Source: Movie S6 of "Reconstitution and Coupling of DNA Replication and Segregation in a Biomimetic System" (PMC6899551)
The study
The authors work with purified components, without cells, towards a minimal synthetic cell. They use bacteriophage T7 proteins to copy plasmid DNA, and the ParMRC system of plasmid R1 for DNA segregation: ParM is an actin-like ATPase that polymerises into filaments, and ParR is the adapter protein that binds the DNA site parC.

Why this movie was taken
Prolonged replication yields particles of DNA co-precipitated with magnesium pyrophosphate (DNA nanoparticles). Here nanoparticles made from a parC-containing plasmid are mixed with ParM (5 µM, about 30 % labelled with Alexa488), ParR (250 nM, unlabelled) and ATP (10 mM) between a slide and coverslip. Single panel, widefield fluorescence; green is ParM only, and the DNA has no separate colour channel. Frames are 20 s apart, 17 frames, about 5 min; no clock is printed. Scale bar 20 µm.

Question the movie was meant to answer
How is ParM distributed relative to the nanoparticles, and does the arrangement of either change over time?

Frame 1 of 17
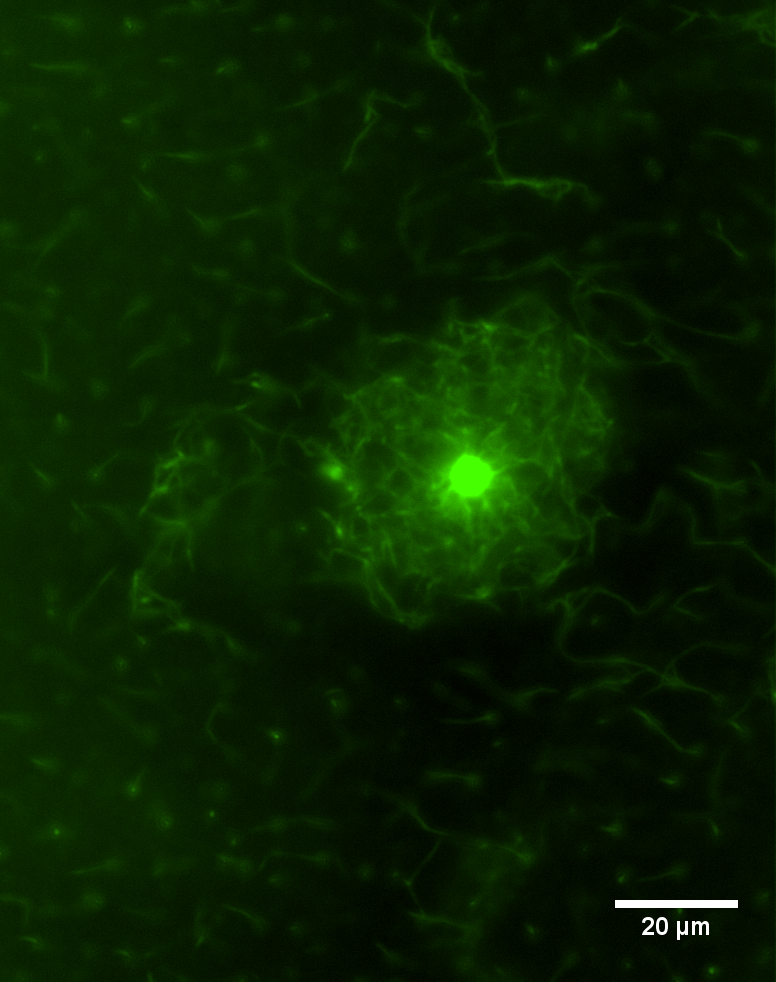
ParM is already polymerised and strongly concentrated around what is probably a parC-DNA nanoparticle or a cluster of them. The DNA is unlabelled, so the particle's position is inferred from ParM.

In plasmid R1, ParR bound to parC captures ParM filament ends. ATP-bound ParM adds at these ends, while uncapped filaments are prone to collapse after ATP hydrolysis (dynamic instability). Filaments from two plasmids pair antiparallel, and their growth pushes the DNA copies apart. A nanoparticle carries many parC copies, so it could nucleate or capture many filaments at once. The movie asks whether such particles organise ParM, and whether growth, turnover or pulling rearranges them.

Here, a saturated ParM core about 7 µm across, its apparent size probably enlarged by glare, sends out short radial fibres, as expected if ParR–parC anchors filament ends. Further out, the fibres lose this radial order and cross into a mesh roughly 50 µm wide, with a small bright ParM focus at its edge. A sparser patch of mesh lies beyond that focus, and separate fibres fill the surrounding solution, so not all polymer is tied to this core. The visible fibres are probably bundles. One frame cannot show whether the aster is growing, contracting or at steady state.

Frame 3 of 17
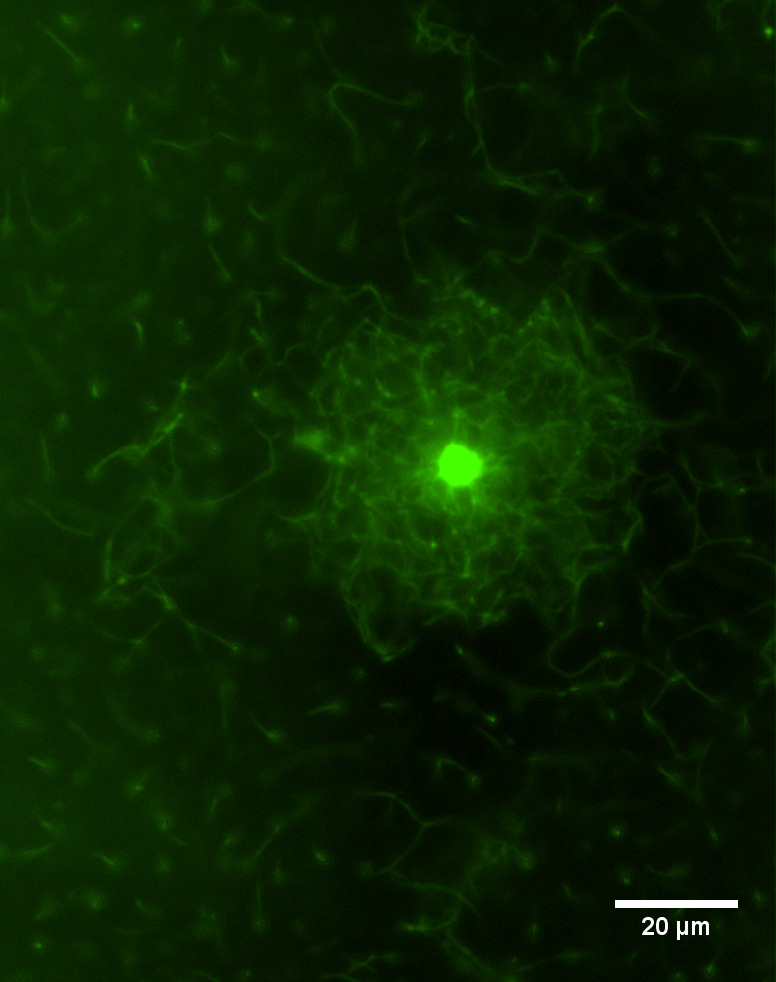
The ParM network is expanding outward from the core, which answers what the first frame could not. In 40 s the mesh widens from about 50 to roughly 60 µm. A loop on its lower margin moves several micrometres farther from the core, and the small ParM focus about 2 µm farther. The sparse patch beyond also shifts outward, while a long fibre above the aster barely moves, so a common drift cannot explain the spreading.

ParM is probably still adding at filament ends held by ParR–parC, so new polymer inserted at the particle pushes older polymer outward. Relaxation of a crowded, bent mesh could also spread it. The mesh opens as it spreads, with clearer gaps between fibres, though a focus change may contribute.

The core keeps its apparent size but shifts about 2 µm, perhaps from unequal pushing. Its spokes look shorter and less distinct, so radial order is not improving. Small fibres in the surrounding solution change position and shape between frames, but 20 s sampling cannot separate turnover from diffusion.

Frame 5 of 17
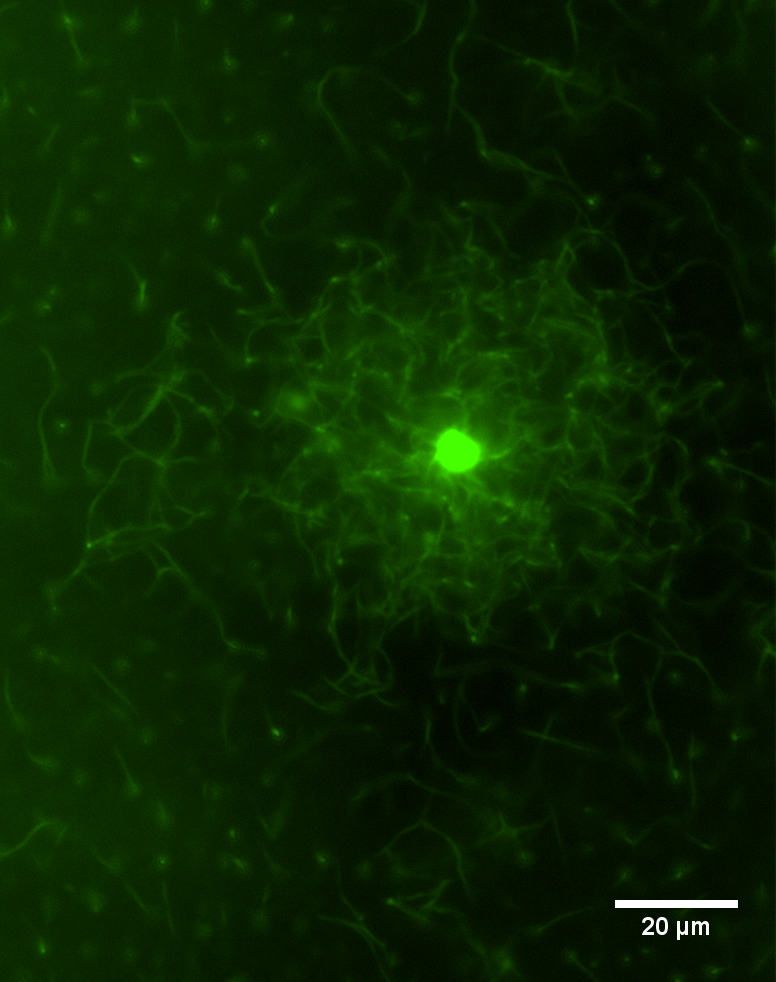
The ParM network keeps expanding around its fixed-size core, and the particle still holds filaments. The mesh grows from nearly 60 to about 63 µm across, and fibres roughly 20–25 µm from the core move outward at about 0.08 µm/s relative to it. The lower loop moves about 8 µm farther from the core and frays into separate fibres, while the small ParM focus moves about 3 µm farther and blurs, probably leaving focus. Expansion is therefore uneven. The core, the focus, the sparse patch and the long fibre above also share a few micrometres of motion in one direction, so a current or bulk drift accompanies the spreading.

Short, often curved spokes are again clear around the core, so their earlier fading was not a lasting loss of radial order. This fits continued insertion at ParR–parC, with bending as older mesh resists. In the same study's bead movie, a ParM spindle drives two beads apart at about 0.085 µm/s, so typical mesh motion is within reach of ParM growth, whereas the loop at 0.2 µm/s is not. Relaxation of the crowded mesh or local flow probably adds to its motion. The margin opens, yet the mesh 12–24 µm from the core stays as bright as before while the whole network's ParM signal rises by about 15 %. New polymer probably replaces what moves out, although some may enter from other depths.

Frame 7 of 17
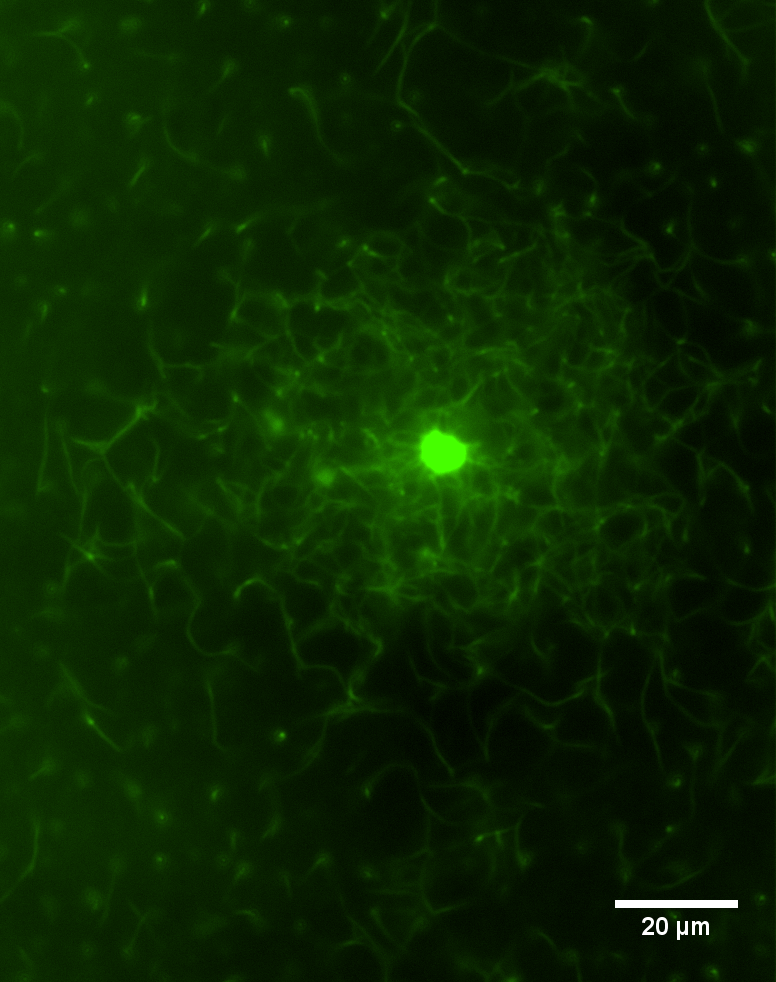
The ParM aster is still spreading, but unevenly and more slowly below. Its mesh reaches about 70 µm and its fibres extend into the gap toward the sparse patch, where the connected loops open into separate fibres. The lower loop opens into a branched junction but recedes only about 2 µm. That average of 0.05 µm/s is compatible with ParM addition at ParR–parC, so the earlier faster retreat probably included relaxation or flow. The first small focus stays about 27 µm from the core.

The particle still anchors short spokes on most sides, with no apparent change in core size. A longer spoke seen on one side 20 s earlier is no longer visible, while one below now extends roughly 10 µm. Growth and collapse could do this, as could bending out of focus. A second blurred focus now appears within the mesh, about 20 µm from the core, perhaps a smaller particle entering focus.

The long upper fibre shifts and bends by several micrometres, so polymer outside the aster is mobile too.

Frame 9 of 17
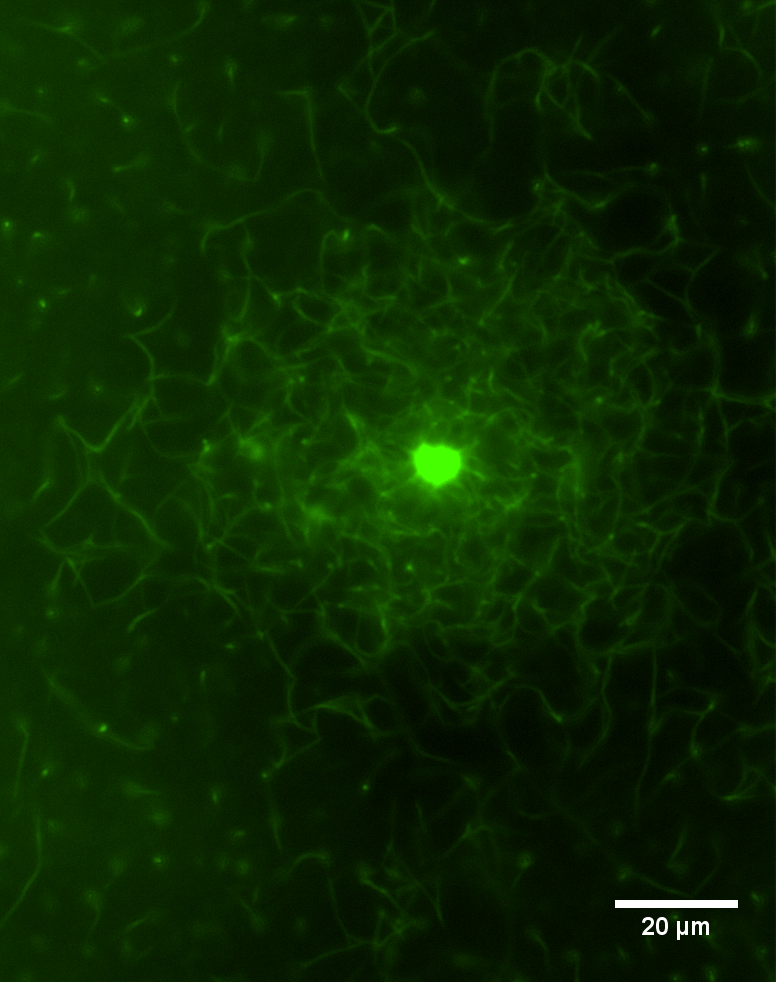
The nanoparticle still organises ParM, and the aster keeps spreading slowly and unevenly. The two blurred foci each recede about 2 µm from the core, to roughly 21 and 30 µm. That averages 0.05 µm/s, about the speed at which the mesh around the core moves outward, and is compatible with ParM insertion at ParR–parC pushing older mesh outward. Drift shared with the core cannot change these spacings, though relaxation could. The branched fibres farthest out on that side hardly move, so the push does not reach everything equally.

The core keeps its size, shifts about 2 µm, and still bears short spokes on most sides. The 10 µm spoke below it vanishes within 20 s, so individual long spokes are short-lived or bend out of focus. Curved fibres crowd closely around the core, as expected if new polymer buckles against older mesh.

Beyond the upper margin, a compact ParM tuft opens into loops about twice as wide. Growth or unbundling away from the core would explain this, as might a focus change. The long upper fibre shifts several micrometres toward the aster and now overlaps its margin, so the mesh may be entangling surrounding polymer.

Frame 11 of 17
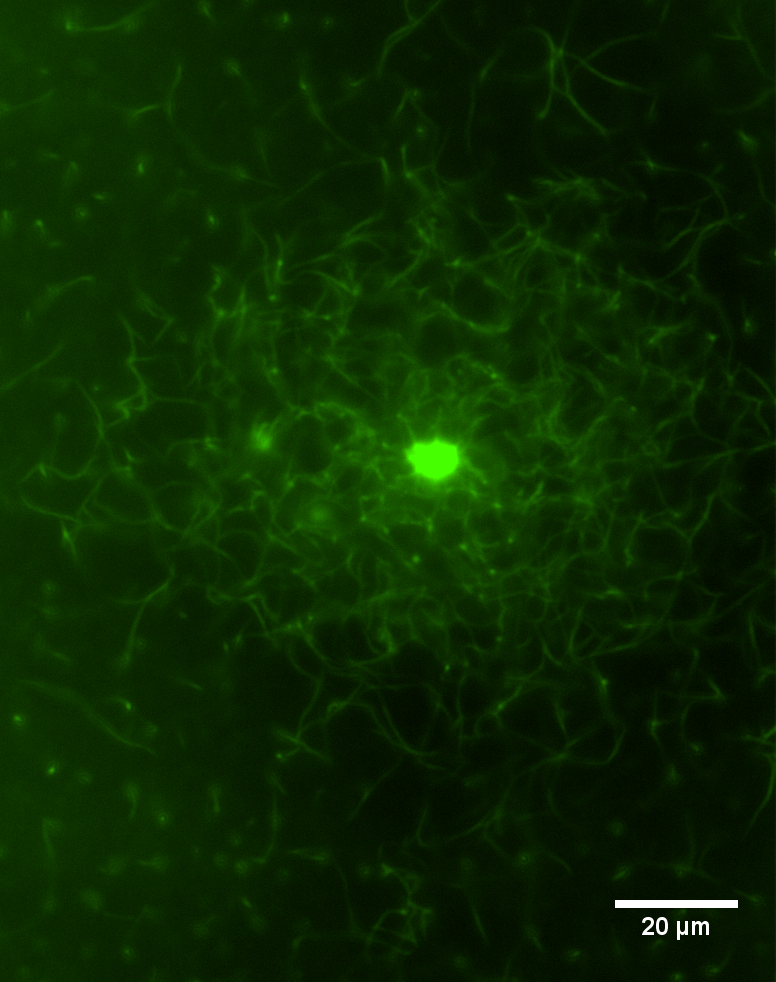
The particle-centred ParM network keeps spreading, but not everything in it is carried outward evenly. Fibres now fill space several micrometres beyond the former upper margin, and the mesh around the core still moves outward at about 0.04–0.05 µm/s. The long fibre there can no longer be traced, so it may have merged into the mesh, broken up or left focus. The mesh also coarsens, with wider gaps above the core and toward the first focus, probably by bundling, because the network's total ParM signal does not fall.

The looped tuft beyond the upper margin straightens into several branches, roughly 10–18 µm long, that meet at one node. ParM can therefore form a small radial array away from the core; no bright ParM particle marks its centre, so bundles crossing or a particle too small to see could hold it.

The first focus sharpens into a small tuft of short fibres, supporting the idea that it is a smaller parC particle with its own ParM. It now lies about 28 µm from the core, 1–2 µm closer than before, while the second stays near 21 µm. Since the surrounding mesh keeps moving outward, local rearrangement probably shifts the first focus.

The core's saturated outline becomes slightly wider and flatter, but short spokes persist, several of them straight on its upper side. ParR–parC probably still holds filament ends while the outer mesh rearranges.

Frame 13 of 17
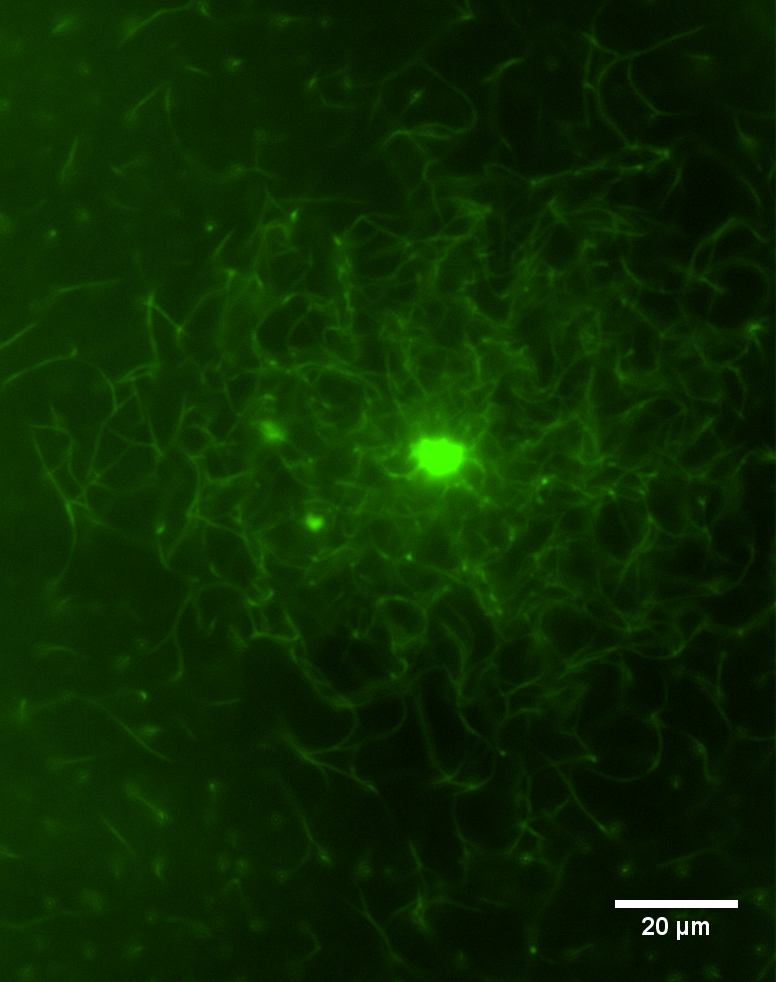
The nanoparticle sends a denser brush of ParM fibres into the space above it, so outward extension continues on this side. Fibres that arched about 14 µm above the core reach roughly 19 µm within 20 s as a straighter plume, then become less orderly. The wide gap there fills in, so the coarsening I described was not lasting. ParM addition at ParR–parC probably feeds the brush, but about 0.25 µm/s is too fast for growth at single ends alone. Release of bent fibres, or polymer entering focus, must contribute.

The second focus sharpens into a compact bright spot, as expected for a smaller ParM-coated particle entering focus. It recedes about 2 µm, to 23 µm, while the first stays near 28 µm and blurs again. Fibres beyond the first focus shift several micrometres sideways and upward, more than the core does, so flow or mesh rearrangement accompanies the pushing. The core hardly changes size, and its spokes persist.

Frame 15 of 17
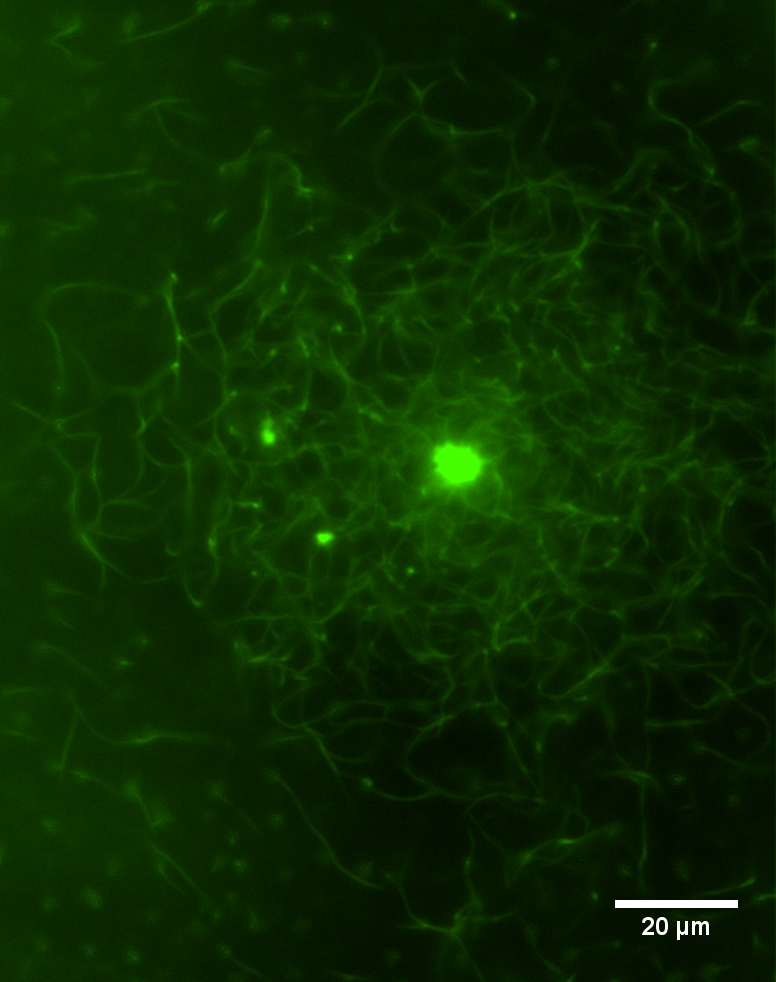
The nanoparticle core and the smaller ParM foci move apart while the mesh still spreads on every side of the core. Over 40 s the first focus goes from about 28 to 31 µm from the core and the second from 23 to 25 µm, while the foci separate from each other by about 3 µm. A fainter ParM point below the core recedes too, from about 17 to 19 µm. Uniform drift cannot change these spacings. At 0.04–0.09 µm/s, ParM insertion at ParR–parC could supply the push, although mesh relaxation or motion in depth could also contribute. This resembles plasmid segregation, but no direct fibre bridge between the particles is visible.

Much of the change comes from the core, which shifts about 3 µm away from the first focus together with the mesh beyond it, while that focus barely moves but sharpens into a two-lobed spot. The mesh on the far side of the core moves faster than the mesh near the foci, so an uneven current may help to draw the particles apart. A long outer fibre moves several micrometres the same way and closes on the nearly stationary focus; this is flow or mesh tension, not outward pushing. The core's straight upper plume gives way to fibres arching around it, probably because new polymer buckles or is swept sideways against older mesh.

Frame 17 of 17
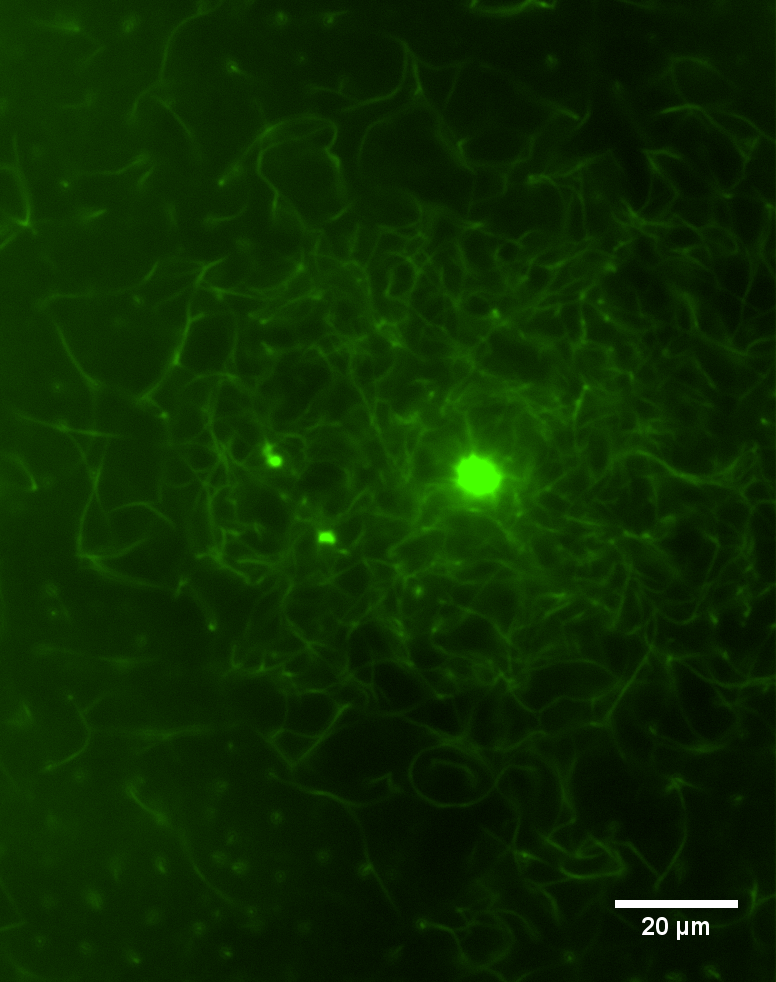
The ParM-bearing particles keep moving away from the nanoparticle core, but expansion becomes one-sided and weakens as the movie ends. Over 40 s the first focus goes from about 31 to 33 µm from the core and the second from 25 to 27 µm; the fainter point below recedes from about 19 to 21 µm. Over the last 80 s the two main foci average roughly 0.04–0.07 µm/s, which ParM addition at ParR–parC could sustain, although relaxation or motion in depth remains possible. The core itself moves about 4 µm, partly with the surrounding mesh, so uneven flow may also contribute. The mesh on the foci's side still moves outward at about 0.04 µm/s relative to the core, whereas on the opposite side it has stopped doing so.

The two foci, however, draw about 4 µm closer to each other, mostly in the first 20 s. Their earlier separation was therefore not lasting, so it cannot support segregation between them; a rearranging mesh probably carries them.

The core stays similar in size and keeps short spokes, including a straight one above it, so it probably still anchors filaments. Below the aster, an arched fibre curls into a loop about 14 µm wide, probably by bending under crowding or flow. ParM thus remains particle-centred while its outer network reorganises; DNA movement itself is inferred.

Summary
ParM adds ATP-bound subunits at its filament ends. ParR on parC binds one end of the filament (PMC3794156), so a parC-rich nanoparticle should act as an organising centre. The DNA is unlabelled, so its position here is inferred from the saturated ParM core.

At 0 s this core, about 7 µm across, already bears short radial spokes inside a tangled mesh about 50 µm wide. The mesh widens to about 63 µm by 80 s, 70 µm by 120 s and 84 µm by 240 s, its margin blurring as it merges with surrounding fibres. Relative to the core, mesh fibres move outward on all sides at about 0.08 µm/s at first and 0.04–0.05 µm/s later, stalling on one side only at the end. From 40 s the inner mesh loses little brightness although polymer keeps moving out of it, and the network's ParM signal rises by more than half by 240 s. New polymer supplied near the particle probably explains this, though polymer entering focus could add. The core changes little in size and keeps its spokes to 320 s, but its round outline flattens to roughly 7.6 by 5.6 µm around 200 s; no piece is seen to leave it. A small ParM focus recedes from about 22 to 33 µm from the core, with a reversal midway. A second, visible from 120 s, recedes from about 20 to 27 µm. Insertion of ParM at the particle probably contributes, along with relaxation and flow.

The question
The movie answers the question partly. ParM is clearly particle-centred: it forms a dense core with spokes, then a disordered mesh, in every frame noted, most plainly frames 1, 5, 13 and 17. Separate fibres also fill the solution, so not all ParM is tied to particles.

The ParM arrangement changes clearly: the mesh expands throughout, fastest in frames 1–5, while its outer fibres reorganise. The particles move too: both foci end farther from the core, which uniform drift cannot explain, although in frames 13–17 much of the change comes from the core moving while the foci lag. Between the foci the distance goes from about 16 to 19 and back to 15 µm. The authors' caption describes one larger nanoparticle being sheared and smaller fragments pushed apart by ParM. The receding foci fit pushing, but breakage of the core is not visible here. Without labelled DNA, a visible bridge or a control lacking ParR or parC, the movie alone does not show active DNA segregation.

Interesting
1. Radial order persists only near the core, where fibres often curve. Insertion at the particle may buckle filaments against older mesh. Moderately sure of the pattern, less of the cause. Bleaching a ring of ParM would show whether marks move outward from the core; confocal stacks would separate bending from focus changes.

2. The small foci have few visible fibres, whereas the core holds an extensive aster. Aster size may depend on parC number or particle size, and the foci may be carried passively by the mesh. Yet the study's two other nanoparticle movies show ParM networks without such a saturated core. Low confidence, because the foci drift in and out of focus and could be ParM aggregates. Labelling DNA and varying particle size, with parC-free particles as a control, would test this.

3. Some fibre displacements (about 0.2 µm/s) exceed both the typical mesh speed and the 0.085 µm/s at which a ParM spindle separates two beads in the same study. Stored bending or flow may release faster motion. Moderately sure that growth alone is insufficient. Inert tracer beads, faster imaging and a ParM titration would separate these causes.

